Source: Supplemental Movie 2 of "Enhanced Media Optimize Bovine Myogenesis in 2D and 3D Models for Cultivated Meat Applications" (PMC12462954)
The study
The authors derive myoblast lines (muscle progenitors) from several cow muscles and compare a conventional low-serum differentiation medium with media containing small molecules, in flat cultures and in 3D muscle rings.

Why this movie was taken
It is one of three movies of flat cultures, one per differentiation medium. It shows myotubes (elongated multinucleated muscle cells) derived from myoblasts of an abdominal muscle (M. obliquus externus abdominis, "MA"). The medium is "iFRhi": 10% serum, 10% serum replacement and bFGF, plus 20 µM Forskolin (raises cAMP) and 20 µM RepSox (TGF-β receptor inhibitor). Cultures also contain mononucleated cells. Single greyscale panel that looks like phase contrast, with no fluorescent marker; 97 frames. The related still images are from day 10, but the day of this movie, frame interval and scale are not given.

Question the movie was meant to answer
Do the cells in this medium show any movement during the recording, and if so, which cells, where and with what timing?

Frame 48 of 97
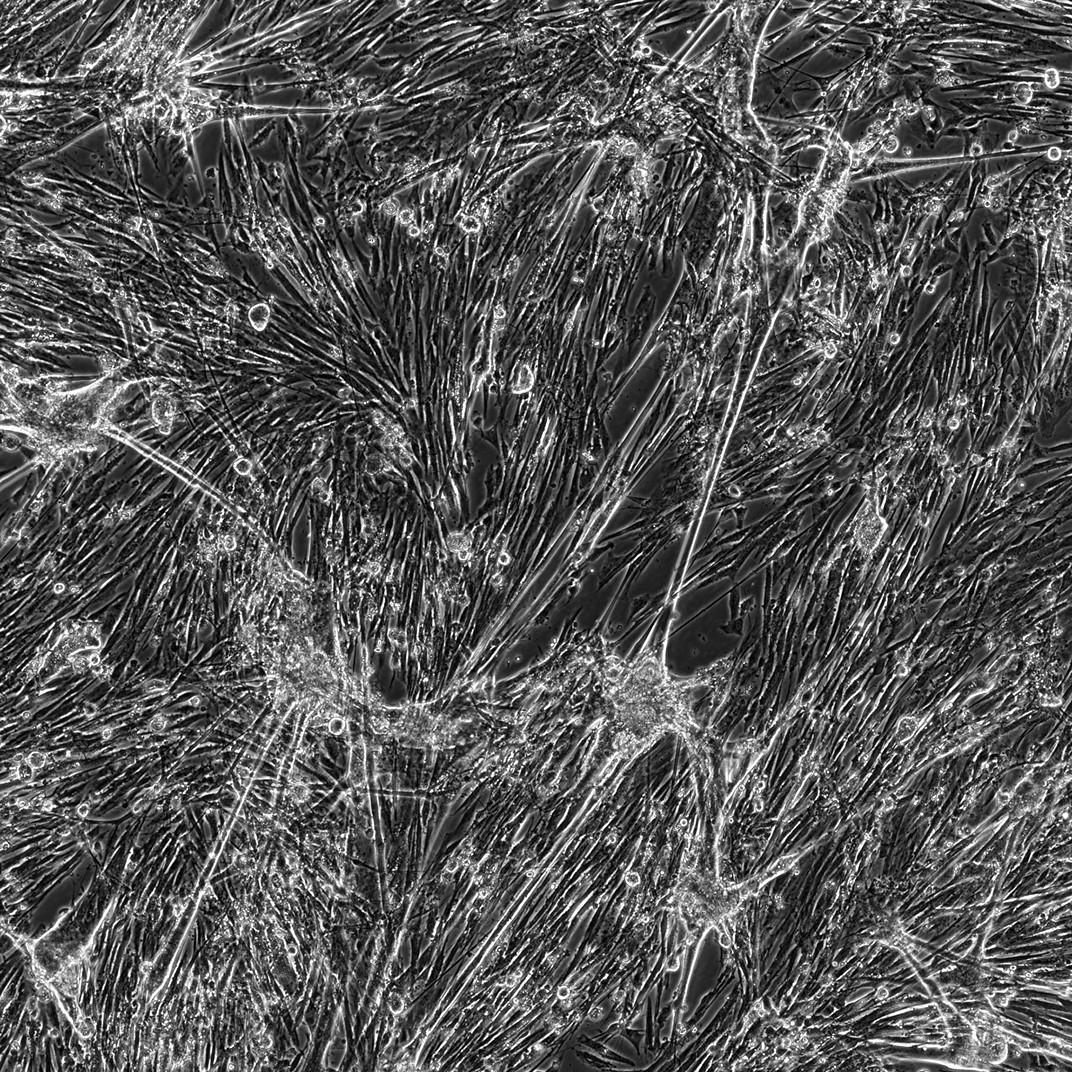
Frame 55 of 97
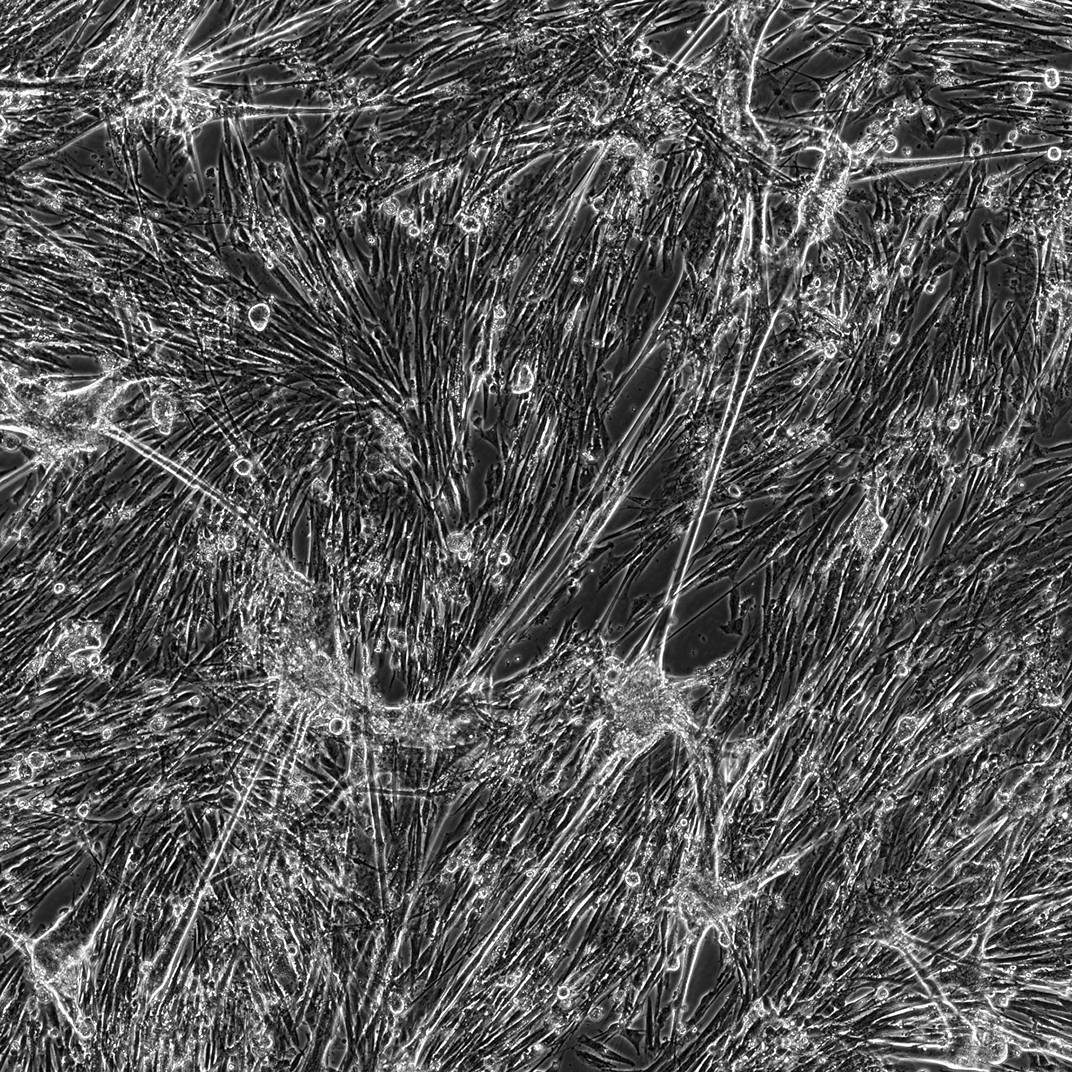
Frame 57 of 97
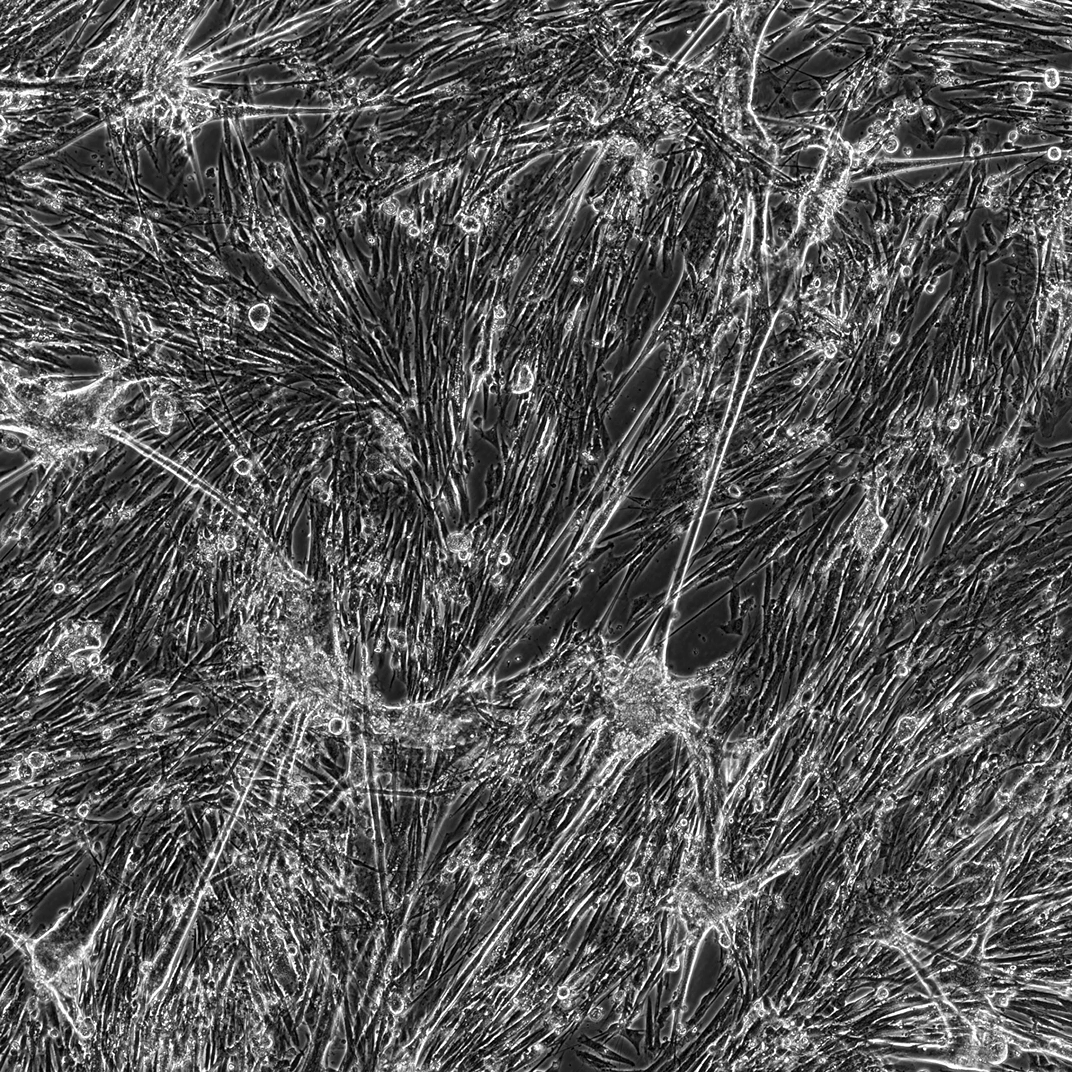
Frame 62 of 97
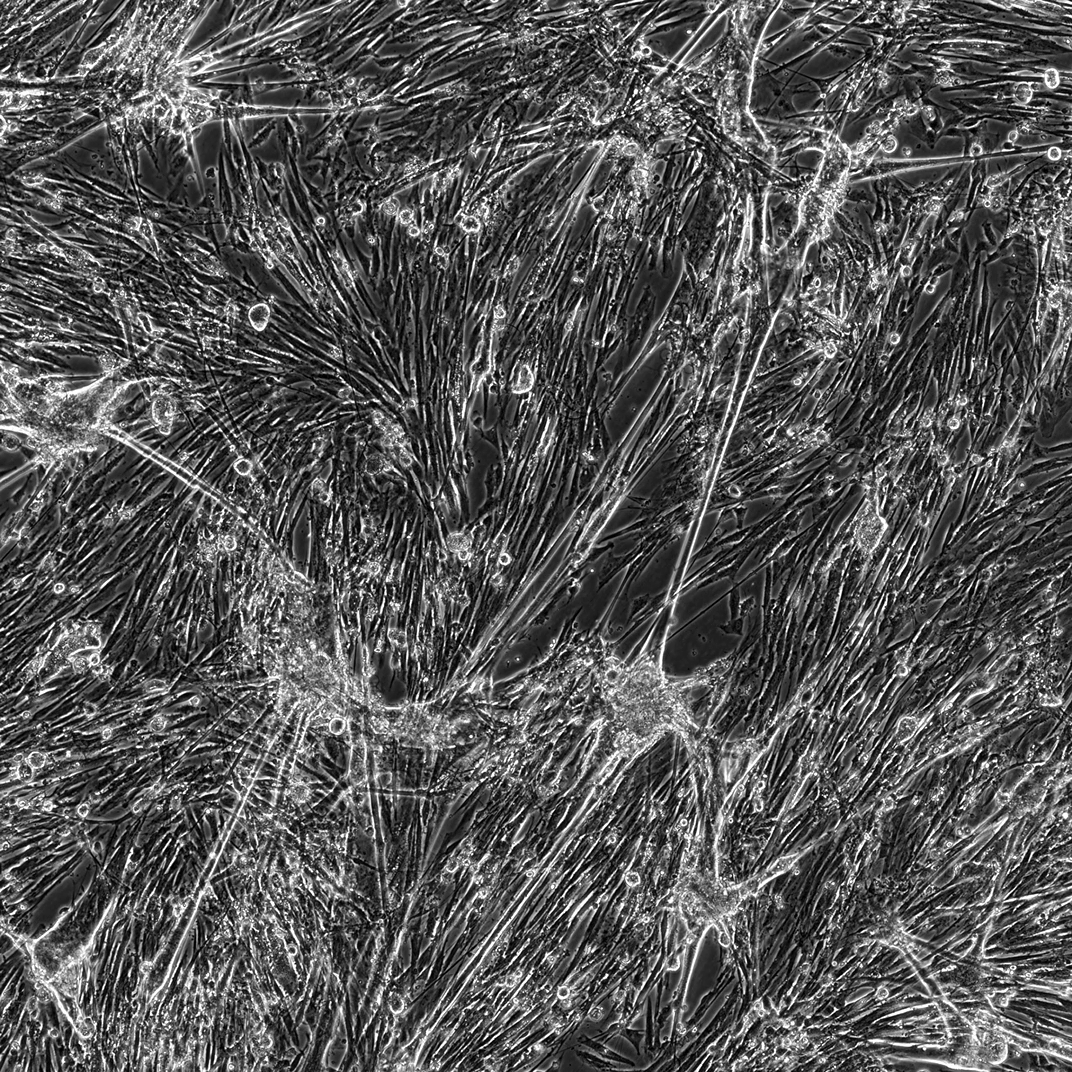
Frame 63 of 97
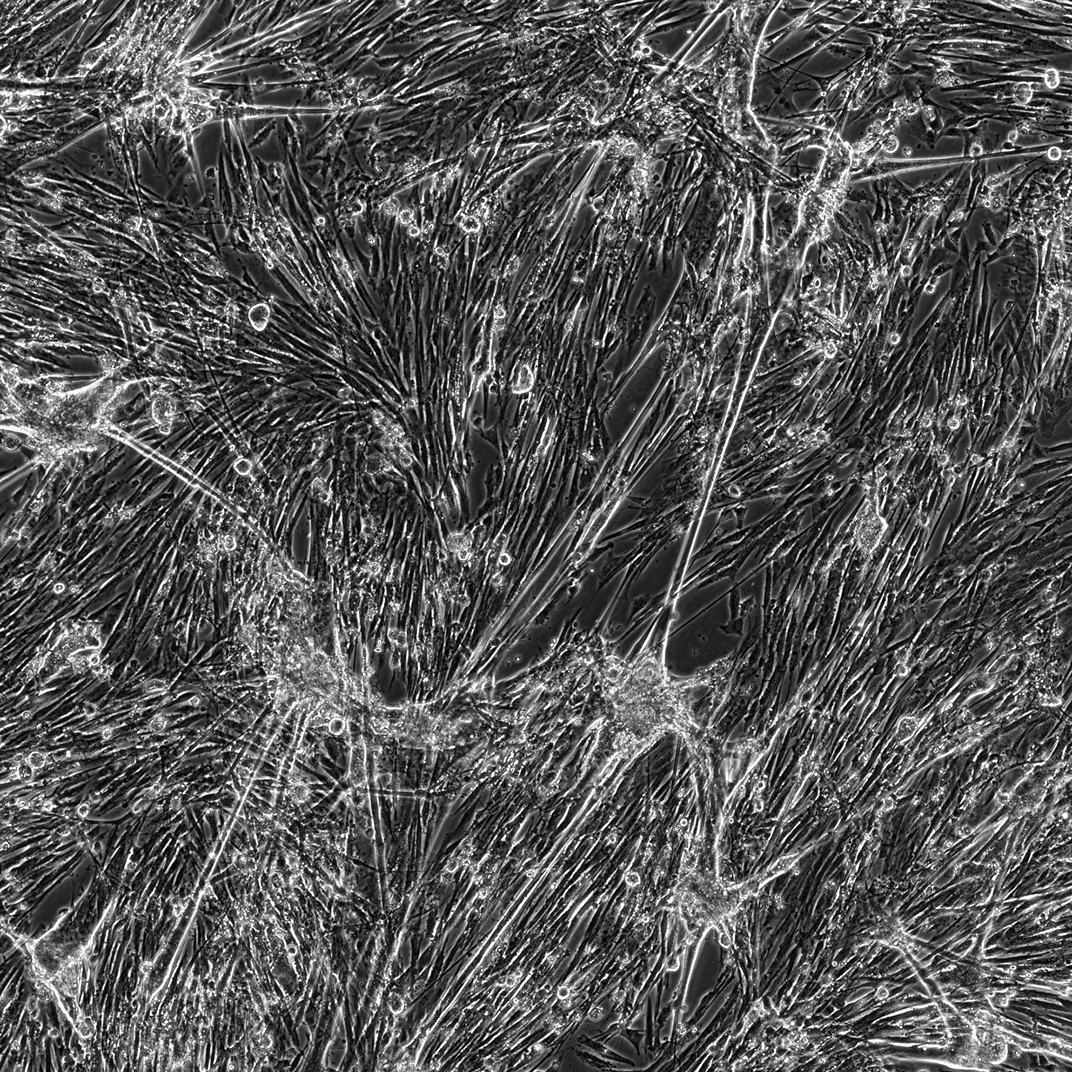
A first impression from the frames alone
One distant clump repeatedly contracts before the central pair, like a pacemaker site. Seen (frame-by-frame notes): the third clump is already moving at frames 50, 60 and 69 while the central pair is at rest, and the pair contracts in the next frame. At 83 it stirs slightly before the pair contracts at 84, and at 97 it is further along its stroke. No bout is recorded in which the pair clearly leads. Inference: a tether should move its foot almost as soon as its far end moves, so a conducted trigger or a stretch-triggered contraction fits better than passive tugging. Established: electrically linked bursting has been reported in cultured rat myotubes [PMC5095645]. A fixed leading site would be notable in a non-innervated bovine culture. Caveat: the lead may be only a fraction of a frame.

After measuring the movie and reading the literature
Apparent pacemaker lead is probably a camera row delay
In a dish of beating cow muscle cells one clump seems to contract before two others, but the delay follows how high in the picture each cell lies, and the same top-first order appears in two muscle-ring movies, so the camera most likely recorded picture rows at different moments.

What could not be tested comes first: the paper does not name the shutter, the dish was not rotated, and no calcium signal exists. The camera explanation is therefore an inference, though a well-supported one.

The first reader's frames are right. The upper clump is displaced at 50, 60, 69, 83 and 97 while the pair is at or nearer rest. But 'always first' is too strong: it is ahead of both in 7 of 12 starts, and the pair is equal or higher in 5. Under one fixed rule it moves with A still in 2 of 11 starts and with B still in 4 of 13; the reverse never occurs. The lead is a fraction of a frame.

A leading clump should give a step in timing at that clump. Instead timing changes gradually with picture height. Over 606 tissue blocks, height explains 86% of the index, a clump step 71%, and both together 86%; an unsupervised mode agrees. The gradient persists in tissue that excludes the clump. Frames picked from lower-tissue timing alone predict whether the clump is ahead or behind in 20 of 20 cases, while left-right timing at equal height predicts nothing.

Two muscle-ring movies show the same direction. The top edge moves with the bottom still in 13 of 42 starts, the reverse in 0 of 42. In Movie 6 this happens although the bottom strand makes by far the larger stroke, and along one side the displacement fades downward within single frames. A shared instrument delay is the simplest account of three different preparations.

Several results went the other way. Choosing frames by one clump's own rise and fall showed little or no gradient. Movie 3 fitted horizontal position better than height. Equal-height regions differ by up to 0.27, and timing inside clumps A and C is not purely vertical. In 14 of 42 ring starts the bottom is higher, which suits late sampling but was not separately proved. A real downward wave would fit the main movie equally well; only the rings argue against it.

Shared beats among the three clumps are real, and the top-left clump is independent. Shared bursts are known in nerve-free rat myotubes (PMC5095645). The paper's text, Figs 2, 6, S2 and S7 report contraction but no regional timing. Rotating the dish or using a global shutter would settle the cause. I would not pursue a pacemaker from this movie.

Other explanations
1. True leading clump with conducted trigger (about 5%). For: C only before pair 2 of 11 / 4 of 13, reverse 0. Against: lead is graded with height, no extra step at C; rat myotube speeds of 150-200 cm/s would cross this field within one frame (inference, no scale given). Needs calcium imaging or a rotated dish: not available.
2. Real wave travelling straight down the picture from above (about 4%). Fits the main movie as well as a row delay does. Against: same direction in two separate rings.
3. Stretch-triggered contraction through the cable (about 1%). Against: gradient continues in tissue below both clumps. Needs cutting the cable: not available.
4. Same start, faster kinetics in C (about 2%). For: C relaxes ahead. Against: graded outside C.
5. Tracking noise or drift: excluded as main cause (displacement many times rest scatter). Movie compression is not fully excluded as a minor source.

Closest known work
PMC5095645, opened as passages: nerve-free rat myotubes fire concomitant bursts, some propagating at 150-200 cm/s, attributed to electrical coupling or incomplete fusion. Same: shared activity without nerves. Differs: electrodes, rat; no fixed leading site in the passages read. After this nothing new is left here beyond shared beats in a bovine culture, which I count as ordinary.
PMC13289718, abstract opening only, not opened: rolling-shutter cameras distort moving scenes by sequential row capture. Same mechanism; no muscle.
PMC7925560, abstract opening only, not opened: bovine 3D muscle contracting on electrical stimulation.

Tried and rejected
Whole-record lag: .03 frame or less; C->A asymmetry .10 (CI .02-.16), C->B about 0; undersampled.
Slope against derivative: weak; main r -.10, Movie 3 -.02 and -.27.
Second mode in Movie 3: rho with height .51 and .28; rho with x -.07 and .38; not decisive.
Held-out shared-signal fit: nearly flat in delay, gives no delay; height beats x in the main movie only (.063 vs .076).
Rise/fall frames chosen by A or C alone: no or weak gradient.
Row flicker: too small to time readout.

